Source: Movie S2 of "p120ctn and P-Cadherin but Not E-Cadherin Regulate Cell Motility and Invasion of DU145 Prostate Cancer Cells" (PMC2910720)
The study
The authors use siRNA to deplete components of adherens junctions (cadherins and the catenins that bind them inside the cell) in human DU145 prostate cancer cells and MCF10A breast epithelial cells, and examine cell-cell contacts, migration and invasion.

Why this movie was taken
It is part of the random-migration assay. DU145 cells, sparsely plated in serum-containing medium, were transfected with siRNA against p120-catenin (p120ctn); which of the two oligos was used is not stated. A separate movie, Movie S1, shows cells given control siRNA. This is a single phase-contrast field with no fluorescent marker, so it does not show protein levels. Filming began about 56 h after transfection, at 37°C and 5% CO2, with one frame every 10 min (96 frames); the printed clock (h:min:s) runs from 00:00:00 to 15:50:00. Scale bar 50 µm.

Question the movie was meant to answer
How do DU145 cells treated with p120ctn siRNA move over about 16 h, and how do they relate to their neighbours?

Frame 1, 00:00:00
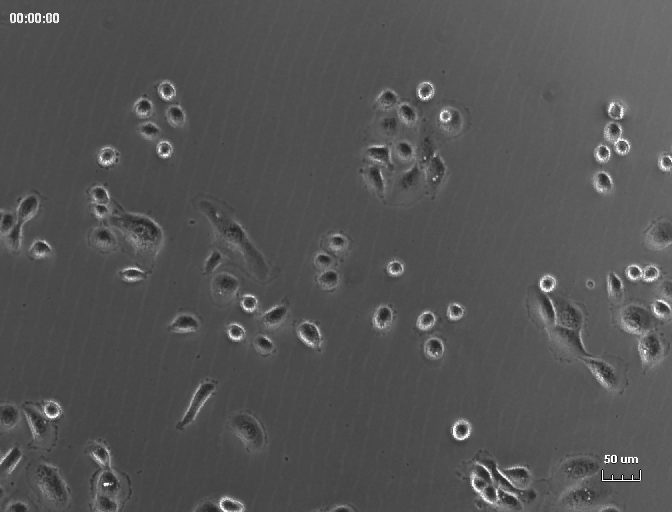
These are DU145 prostate cancer cells, plated sparsely enough that each can crawl alone or hold on to neighbours. Epithelial cells normally cohere through cadherins, which bind cadherins on the next cell and connect through β- and α-catenin to actin. In other work, p120-catenin binds the cadherin tail near the membrane and shields it from endocytosis, and it also tunes Rho and Rac, so its loss could alter both adhesion and crawling. The experiment asks how cells given p120ctn siRNA move and whether their contacts last; phase contrast cannot show how far the protein has fallen in any one cell.

About 56 h after transfection, the population is mixed. Some cells have spread thin lamellae over the substrate, others are elongated, and many are small, round and phase-bright, so weakly spread, in mitosis or dying; one frame cannot say which. Contact is not abolished: an island of around ten cells sits together in the upper field, and in the close-up three cells abut closely while a fourth joins them only by a narrow, drawn-out tail, perhaps a contact under tension. Elsewhere, cells lie in loose groups with gaps between them, which could mean failed adhesion, recent separation or simply sparse plating. Only their later movement can distinguish these.

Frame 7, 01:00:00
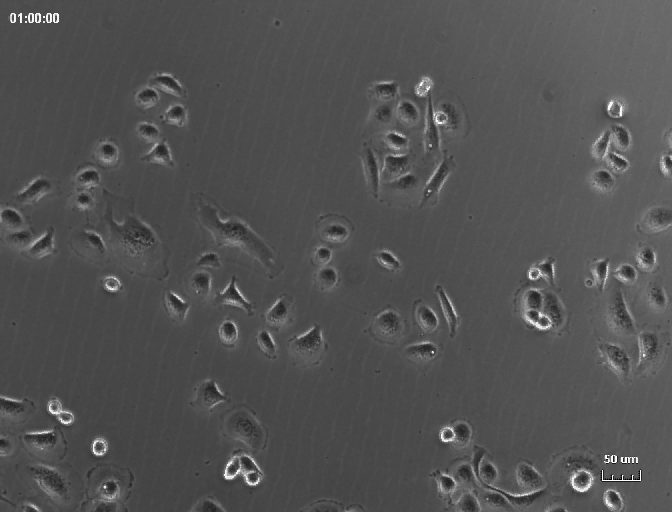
Cell division is driving much of the remodelling in this hour. In the four-cell group, the middle cell pulled in its spread body, and its link to the outer cell thinned to a thread and was gone by 00:30. It then became a bright sphere and split in two by 00:40. The outer cell drew away toward neighbours on its other side. The contact was therefore probably lost largely to mitotic rounding, which retracts a cell's edges, so it is weak evidence for failed adhesion after p120ctn siRNA. The daughters still abut the two flat cells.

The isolated round cell below also divided, and one daughter is already flattening. Other round cells spread or elongated without dividing, including the small central group, so they were viable and probably re-attaching, perhaps after earlier divisions. The upper island persists, but its cells narrowed and gaps opened between them: looser contact, though not yet dispersal. Without the control movie, this cannot be credited to p120ctn loss.

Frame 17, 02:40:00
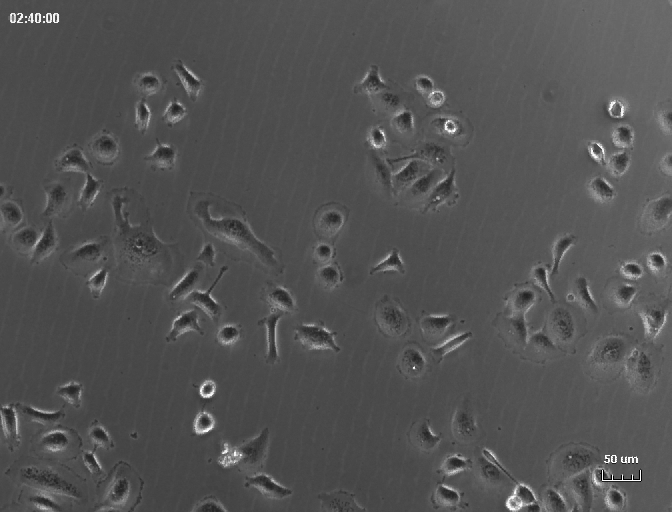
The cells cycle between rounding and re-spreading, and their contacts loosen and re-form along with it. In the four-cell group, the two daughters flattened by about 02:10 and came to share a broad, spread patch with their older neighbours. This supports the mitotic-rounding explanation for the earlier loosening and shows that adhesion can still be rebuilt, although by 02:40 a gap is opening in the middle of the patch. The upper island reorganises rather than dispersing: its lower cells pack closely while its upper members drift apart.

Away from these groups, contacts are mostly brief or narrow. At lower left, a sphere divided by 01:20, and its daughters re-spread, now touching mainly by a narrow tip. A tripod-shaped cell polarised and crawled, leaving a long, thin tail, probably because rear detachment lags behind advance. It touched a neighbour without forming a lasting broad border.

Not all bright cells were dividing. Near the lower edge, one of three bright bodies that had appeared together by 00:20 broke into blebs by 01:40, probably apoptosis, while its companions spread. Nearby, two flat cells rounded up between 02:30 and 02:40, for reasons not yet clear.

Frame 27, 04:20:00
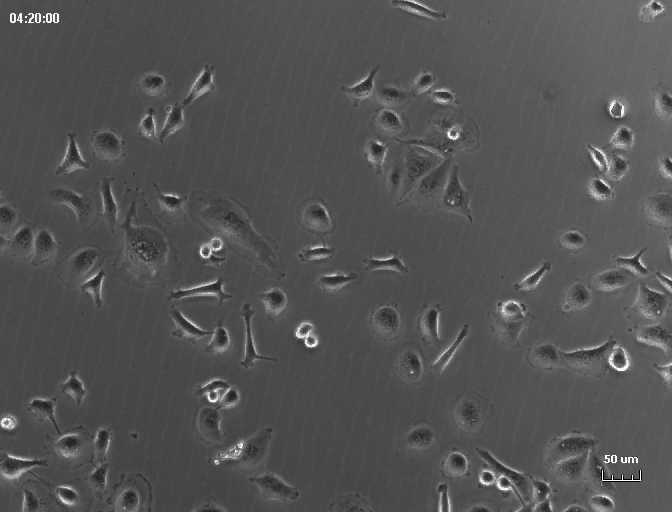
Mitosis is still reshaping contacts. The two flat cells whose rounding was unexplained have both divided by 03:30, so they were entering mitosis. By 04:20 their daughters are re-spreading, some side by side, though sister cells start out adjacent, so this is weak evidence for adhesion. At least three more cells round and split, so the treated cells are clearly still proliferating.

The rebuilt four-cell patch did not last. One cell rounds by 03:00 and divides by 03:30, and a gap now separates it from the rest. The remaining cells stretch into a chain with a newly rounded cell at its end, possibly the next to divide. Adhesion here re-forms but is easily broken.

Interphase cells tell a similar story: the elongated cells at centre-left slide past one another and keep mostly gaps or tip contacts. The upper island's lower cells, however, still share broad borders. Variable knockdown could explain this difference, as could local crowding; phase contrast cannot decide.

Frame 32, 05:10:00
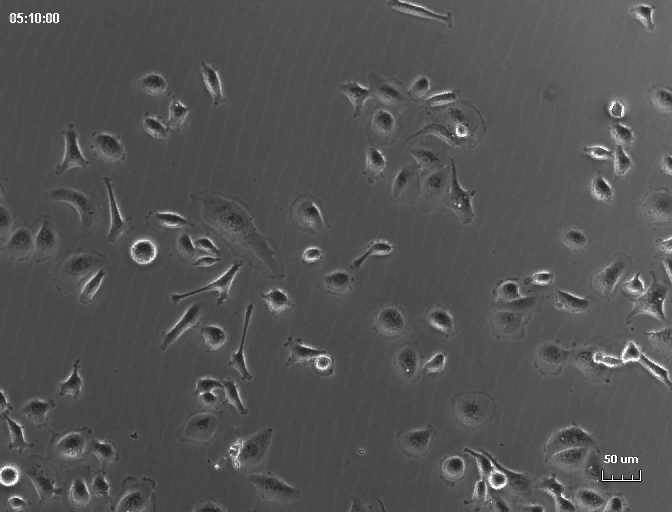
Contacts are now coming apart between cells that are not dividing, which mitotic rounding cannot explain. Left of centre, two neighbours joined by a narrow tip separated by 04:40 as one withdrew its process. It then became a spindle, and the two remain apart. At upper left, a cell released its neighbour by 04:50, shortening before elongating again. Probably actomyosin contraction pulled against contacts too weak or small to hold, but brief contacts could also be normal for sparse DU145 cells.

Even the upper island's lower cells, whose broad borders had held, have drawn in and opened gaps, though thin lamellae still join some.

Division continues. A very large, flat cell collapsed into a sphere by 04:50, probably entering mitosis, and has not yet split. The rounded cell at the chain's end lengthened by 05:00 and gave way to narrow bright bodies, probably its daughters. Sister cells near the centre re-spread out of step: one has already polarised while the other stays round against it.

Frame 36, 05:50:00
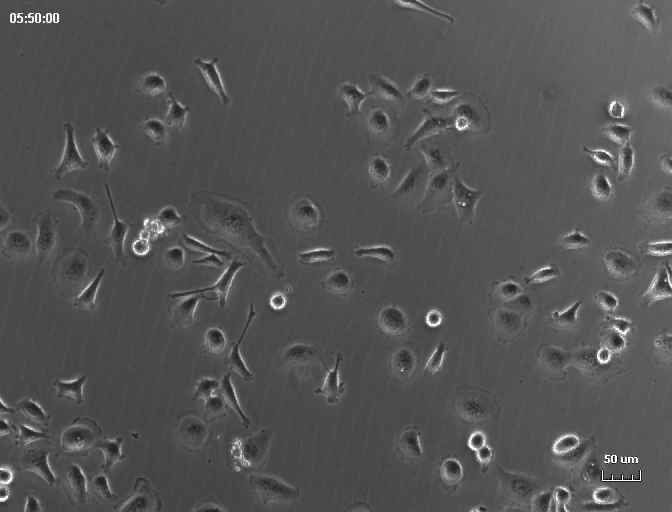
Contact in this population is selective: some neighbours hold broad borders while newborn and crawling cells let go. The compact trio right of centre stays joined throughout, and the two flat cells below it remain linked. The sisters near the centre, by contrast, pull apart as they spread, leaving a gap spanned at most by a thin process. That separation is not mitotic retraction, though it may be ordinary post-division motility.

The presumed daughters at the chain's end became two abutting spheres; by 05:50 one is flattening. The adjoining elongated cell makes and breaks contact with them: it touches at 05:10, stands clear by 05:30, touches again at 05:40 and then recoils into a compact body within 10 min. A tailed cell near the centre also drew in its tail between 05:40 and 05:50, suggesting slow advance followed by abrupt rear release.

Two more isolated cells rounded by 05:40, and a lower-right cell rounded against its flat partner, probably entering mitosis. The very large rounded cell broke into several unequal bodies instead of two clean daughters: abnormal multipolar division, blebbing division or mitotic death are all possible.

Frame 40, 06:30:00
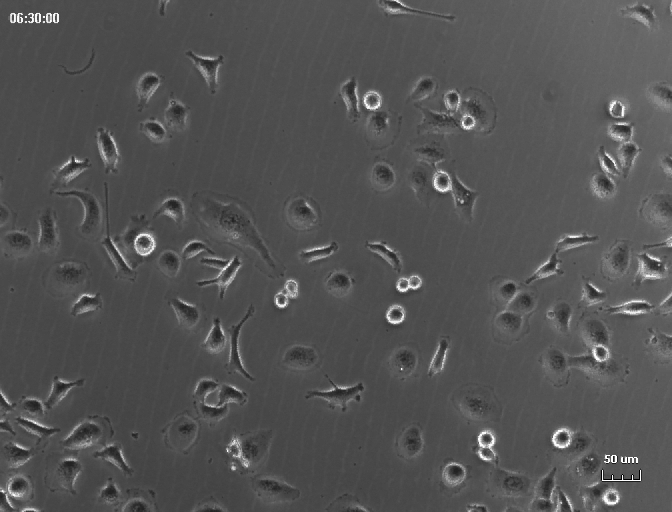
Two processes pull on contacts at once: entry into mitosis, and crawling that makes and breaks small junctions. In the upper island, a flat cell balls up between 06:10 and 06:20 but still abuts one neighbour and keeps a thin link to another. Rounding therefore shrinks this contact without fully releasing it, so some adhesion persists. Another island cell rounded by 06:00, and wider gaps open around the group.

Two isolated spheres divided by 06:10 and 06:20; the second now shows three bodies, perhaps daughters with a bleb or an unequal division. The very large cell was not dying: by 06:00 its fragments had resolved into one sphere with a ruffling body against it, and from 06:20 that body spreads as a broad lamella beside and under the sphere. The storm of blebs at 05:40–05:50 was therefore probably a blebbing division, with one daughter regaining anchorage well before the other.

Right of centre, two spindle cells extended and met tip to tip by 06:30, while the adjacent trio kept its broad borders. Cells can evidently still make new contacts; whether this one lasts will be more telling.

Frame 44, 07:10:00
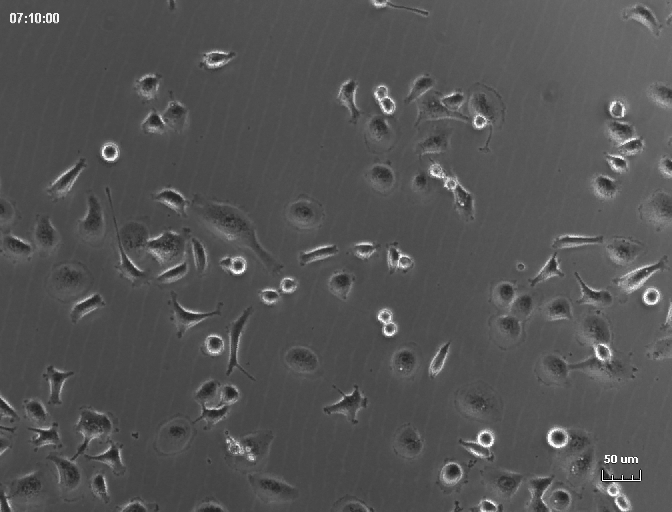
Division is still breaking up the upper island. Its isolated sphere elongates at 06:40 and splits by 06:50 into irregular, blebbing daughters that become two smooth, compact cells by 07:10. The cell that rounded while keeping two contacts also divides by about 07:00. Its daughters stay against the angular neighbour, and only a fine thread, perhaps a retraction fibre, still runs toward the flat cell on the other side; mitosis reduced that contact without clearly ending it. The central sphere divides by 07:00 too. The earlier trio of small bodies resolves into two separating daughters, which favours a transient bleb.

The very large cell's division also completes: its second daughter flattens between 06:50 and 07:00, leaving two large flat cells side by side.

Contact loss without division continues. A central spindle that met two newborn cells shrank to a near-sphere by 07:00, then began to elongate again, now apart. Such a brief collapse looks more like actomyosin contraction releasing weak anchorage than mitosis. The tip-to-tip spindle pair now meets narrowly at most, with no broad border formed, while the compact trio stays joined. Adhesion therefore remains uneven between cells, and the cause, knockdown or otherwise, stays open.

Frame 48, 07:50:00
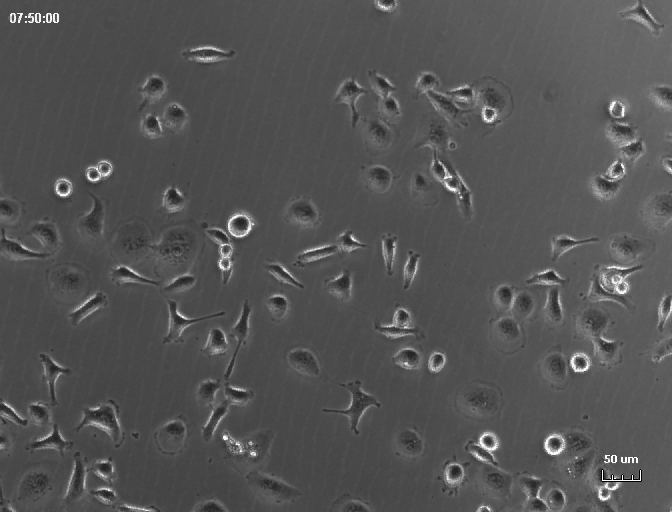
Cells are exchanging contacts rather than simply dispersing. The large elongated cell left of centre pulled free of its upper neighbour by 07:20 and was a sphere by 07:30. It is still undivided, so this loss is probably mitotic rounding. The isolated sphere at upper left divides at about 07:30, just before a nearby spindle rounds up. Another sphere, lower down, flattened by 07:20 without dividing, so rounding alone does not prove mitosis.

The long-tailed cell lost its tail abruptly between 07:30 and 07:40, again suggesting that rear adhesions yield suddenly under contractile tension. Beside it, the two daughters of the very large cell spread widely while one narrow bridge joins them. Because they are sisters, that bridge is probably what cytokinesis left behind and says little about adhesion.

Newborn cells differ too: two sisters near the centre become separate spindles, whereas the upper island's daughters spread while still adjacent. Its small bright cells elongate side by side, and one thickens the fine thread to its flat neighbour into a process, so a contact thinned by mitosis is being rebuilt. The compact trio stays joined. Treated cells can thus still associate, though touching does not show that mature junctions formed.

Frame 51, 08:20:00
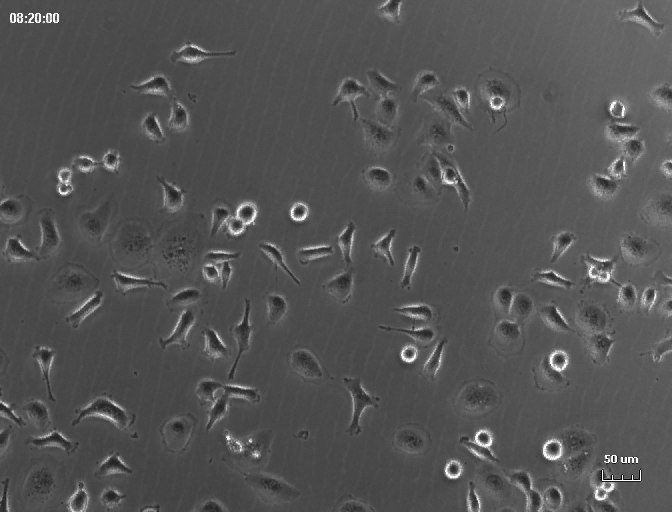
Contractile retraction is now releasing contacts in cells that show no sign of mitosis. At right, a flat cell bowed around the bright cluster stretched into a crescent at 08:00, then recoiled within 10 min into a compact oval that keeps at most a thin thread to its former neighbours. A branched cell left of centre and the star-shaped cell likewise lost long arms between frames, probably because their adhesions gave way under actomyosin tension.

Division continues alongside. The sphere I left undivided splits by 08:00, blebs, and settles into two touching spheres; another splits at upper left by 08:20, while the earlier pair beside it spreads apart with only a thin link. A flat cell near the centre balls up by 08:10, so may be entering mitosis.

Right of centre, the second of two sisters born at about 07:00 spreads alongside the first, but a gap opens between them with at most a fine bridge, which may be a remnant of cytokinesis rather than a junction. The compact trio stays joined, so weak cohesion is not uniform, and p120ctn loss cannot be assigned as its cause.

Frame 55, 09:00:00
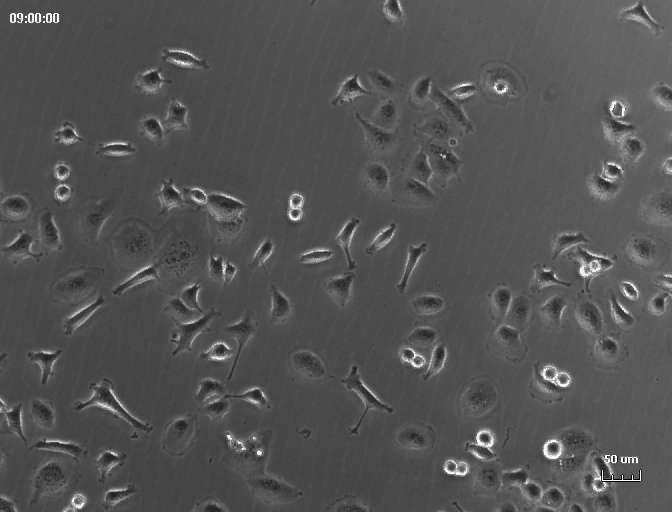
The thin links between daughter cells are being drawn out as they crawl apart, and this need not be failed adhesion. At upper left, the sisters from the division near 07:30 pull a thread taut by 08:40, and by 09:00 only a faint, beaded strand spans the gap. Given its shape and timing, the thread was probably the midbody bridge left by cytokinesis, thinning under traction on its way to abscission. The newer pair below also parts by 09:00 while both cells are still round.

Other sisters stay together: beside the large flat cells, one bright cell flattens by 08:30 and its partner by 09:00, the two overlapping or touching broadly. Four more spheres divide, two by 08:30 and two by 08:50. Two long-tailed cells lose their tails within single 10 min steps, then re-elongate, consistent with abrupt rear release. A bright upper-island cell spreads flat against its neighbours, and the compact trio holds, so cohesion remains uneven rather than absent.

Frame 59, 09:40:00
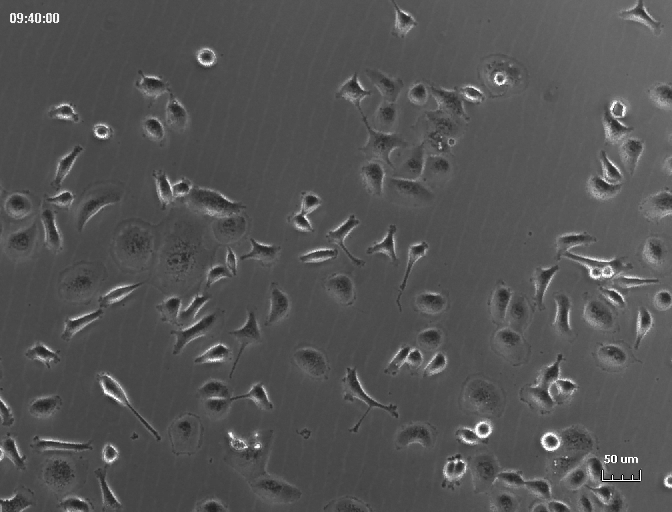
Contacts are again giving way between interphase cells, while newborn cells re-spread. At right, a bright oval cell flattens and meets its spindle neighbour by 09:10, but they part by 09:30 without either rounding up. Just below the large flat cell there, the border with its flat partner narrows to a tip by 09:20 and is then lost. These contacts probably yield to traction from the crawling cells, although the movie cannot show whether their cadherins are depleted.

By contrast, the daughters perched on a flat cell start to spread from 09:20 and stay pressed against it and each other. The central sisters also spread while still touching, and the compact trio holds.

At upper left, one spindle rounds by 09:10 and another by 09:40, probably for mitosis; neither has divided. The newer sister pair there becomes separate crawling cells. The large branched cell at lower left collapses its arms into one long tail, mostly between 09:30 and 09:40, again consistent with abrupt release from the substrate.

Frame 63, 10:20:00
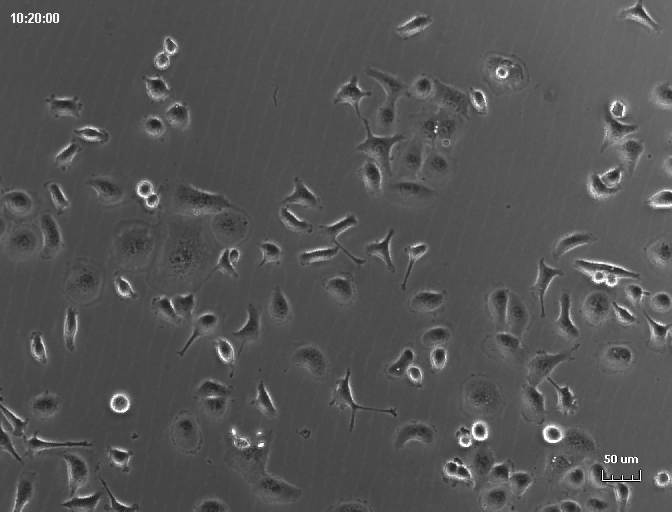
Several cells round up and then spread again without dividing, so here rounding itself is a sign of lost anchorage as much as of mitosis. Below the large flat cells, a spindle drops its tip contact by 09:50, is a sphere at 10:00 and re-spreads undivided by 10:20; another nearby rounds at 10:00 and is already elongating by 10:10. Actomyosin contraction overcoming weak substrate adhesion is the probable cause. At upper left, one sphere divides by 10:20 but the other re-spreads without dividing, so my mitosis reading was wrong for that cell. Two neighbours beside the large flat cells also round up together, ending as touching spheres that resemble daughters but are not.

The long-tailed cell retracts its tail into a sphere by 10:00 and remains undivided, so mitosis is possible. A thin link from a triangular cell to two flat neighbours survives until 10:00, then disappears by 10:10 as the cell contracts into a spindle. The central sisters spread apart, while the compact trio stays joined.

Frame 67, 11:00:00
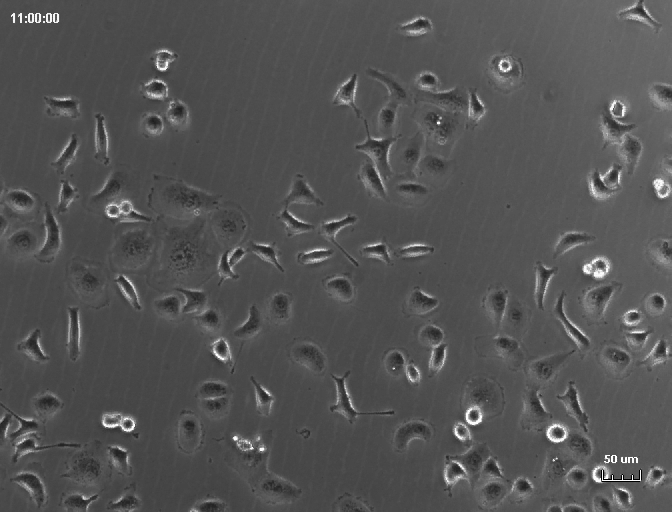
Adhesion to the substrate keeps yielding abruptly, and cells then re-polarise along new axes. At right, the long spindle carrying two small bright bodies collapses into a sphere between 10:30 and 10:40 with those bodies still stuck to it, and stays round; contraction or mitotic entry could explain this. Right of centre, a tailed cell draws its tail in more gradually, shortening it by 10:40 and losing it by 10:50, as its body elongates almost perpendicular to the old tail.

A contact also fails without rounding: below the triangular cell, a spiky cell keeps its narrow process toward its neighbours until 10:40, then draws it in and elongates alone.

Division accounts for other shape changes. The lower-left sphere splits by 10:50, and a right-edge cell that rounded at 10:30 appears divided by 11:00. Of the two touching non-sister spheres, one has apparently spread into a spindle while the other divided. Two lower-right spheres behave differently: round since 05:20 and 05:40, they remain undivided after five hours, when most rounded cells here divide within about an hour. Mitotic arrest, lost anchorage or slow death could hold them. In the upper island, a bright oval cell spreads against its flat neighbour, and the compact trio holds, so cohesion remains selective.

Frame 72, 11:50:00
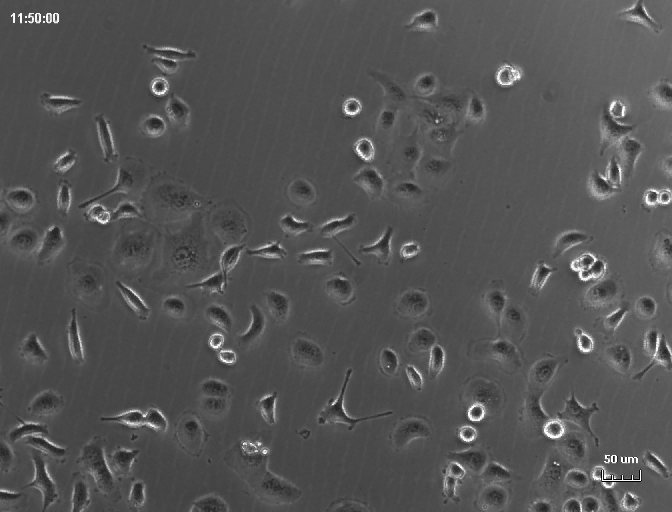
Substrate anchorage and cell division are again reshaping contacts together. At the upper island's left edge, two cells joined end to end by thin processes come apart at 11:10, are re-joined by only a fine strand at 11:30–11:40, and both become bright, compact bodies by 11:50 with the link gone. Mitotic entry or contractile release could explain this; neither has divided. At right, the long spindle recoils between 11:30 and 11:40 into a pear shape with a terminal bulb, which suggests that one end's adhesions suddenly yielded to actomyosin tension.

The sphere carrying small bright bodies becomes a cluster of about four spheres by 11:30, so it was probably mitotic. The right-edge cell I called divided at 11:00 is a single sphere at 11:10 and splits only by 11:50, so the earlier shape was probably a bleb.

Contacts also form: left of centre, a cell leaves its rounded neighbour, elongates and meets two spindles at a narrow tip. The lower-left daughters re-spread still touching, and the compact trio holds.

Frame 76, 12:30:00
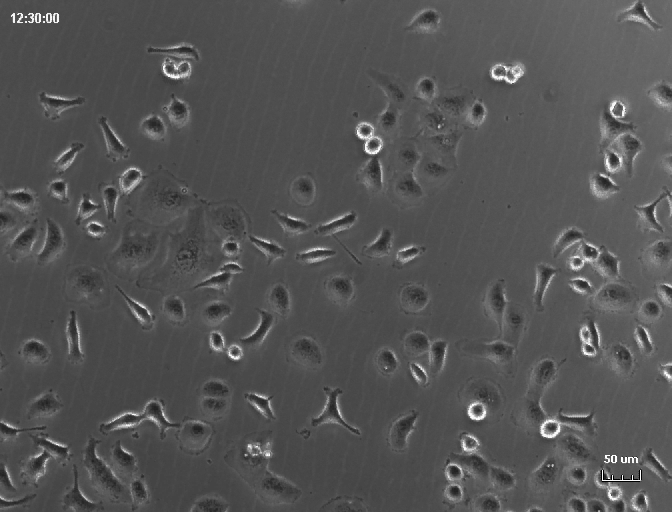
Cytoskeletal contraction and division keep converting spread cells to spheres, but newborn cells regain anchorage within tens of minutes. The four-body cluster at right loosens from 12:00 and by 12:30 has two angular, spread cells, an elongating cell and one small sphere, some still touching. At least one small body it carried was therefore probably a living cell, not debris. At the right edge, a recent daughter also spreads and becomes star-shaped.

I attributed the pear-shaped cell's recoil to adhesion failure, but it rounds by 12:00 and apparently divides by 12:20, so mitotic entry is likelier.

Other contacts break abruptly: a long-tailed cell at far right balls up by 12:00, leaving its spindle partner and briefly trailing a straight tail. At the upper island's edge, the upper of two separate spheres shifts about 40 µm between 12:10 and 12:20 and comes to rest against the lower one. Both keep their full size, so they are not sisters from a division; a residual tether, or drift of a loosely attached cell, probably brought them together. The compact trio stays joined.

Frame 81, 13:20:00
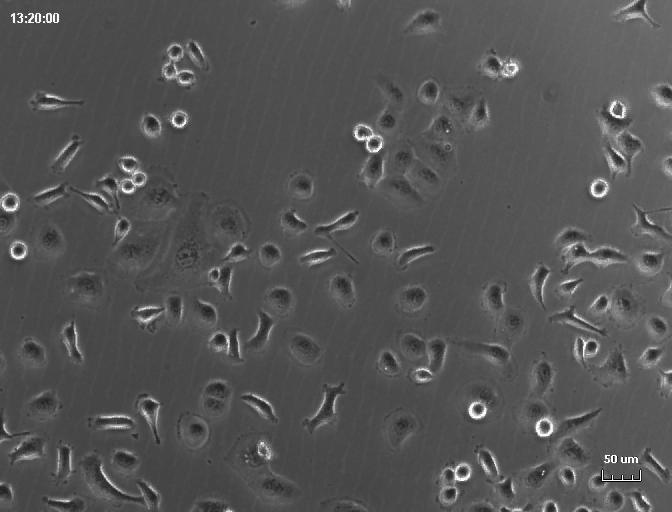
Rounding is again feeding two different outcomes. Beside the large flat cells, one cell balls up by 12:40, furrows at 13:00 and is two touching daughters by 13:10. A nearby spindle collapses to a sphere over that last step and ends against them, so that trio mixes sisters with a non-sister. Just below the flat cells, another spindle rounds by 12:40 but re-spreads undivided, more like contractile loss of anchorage. At far left, two cells round by 12:50 and 13:10, the second detaching from its neighbour; both are still undivided. At upper left, a sphere lying against a small spread cell and a spindle divides from about 12:30, leaving two small spheres beside that neighbour by 12:50. The neighbour then rounds too, so the three round bodies seen by 13:10 are another mixed trio, not a three-way division.

Without rounding, two joined cells at lower left separate, probably under traction. Conversely, cells in the right-hand cluster spread into broad contact. The compact trio now seems looser, its upper cell having shortened, so its cohesion may not be permanent.

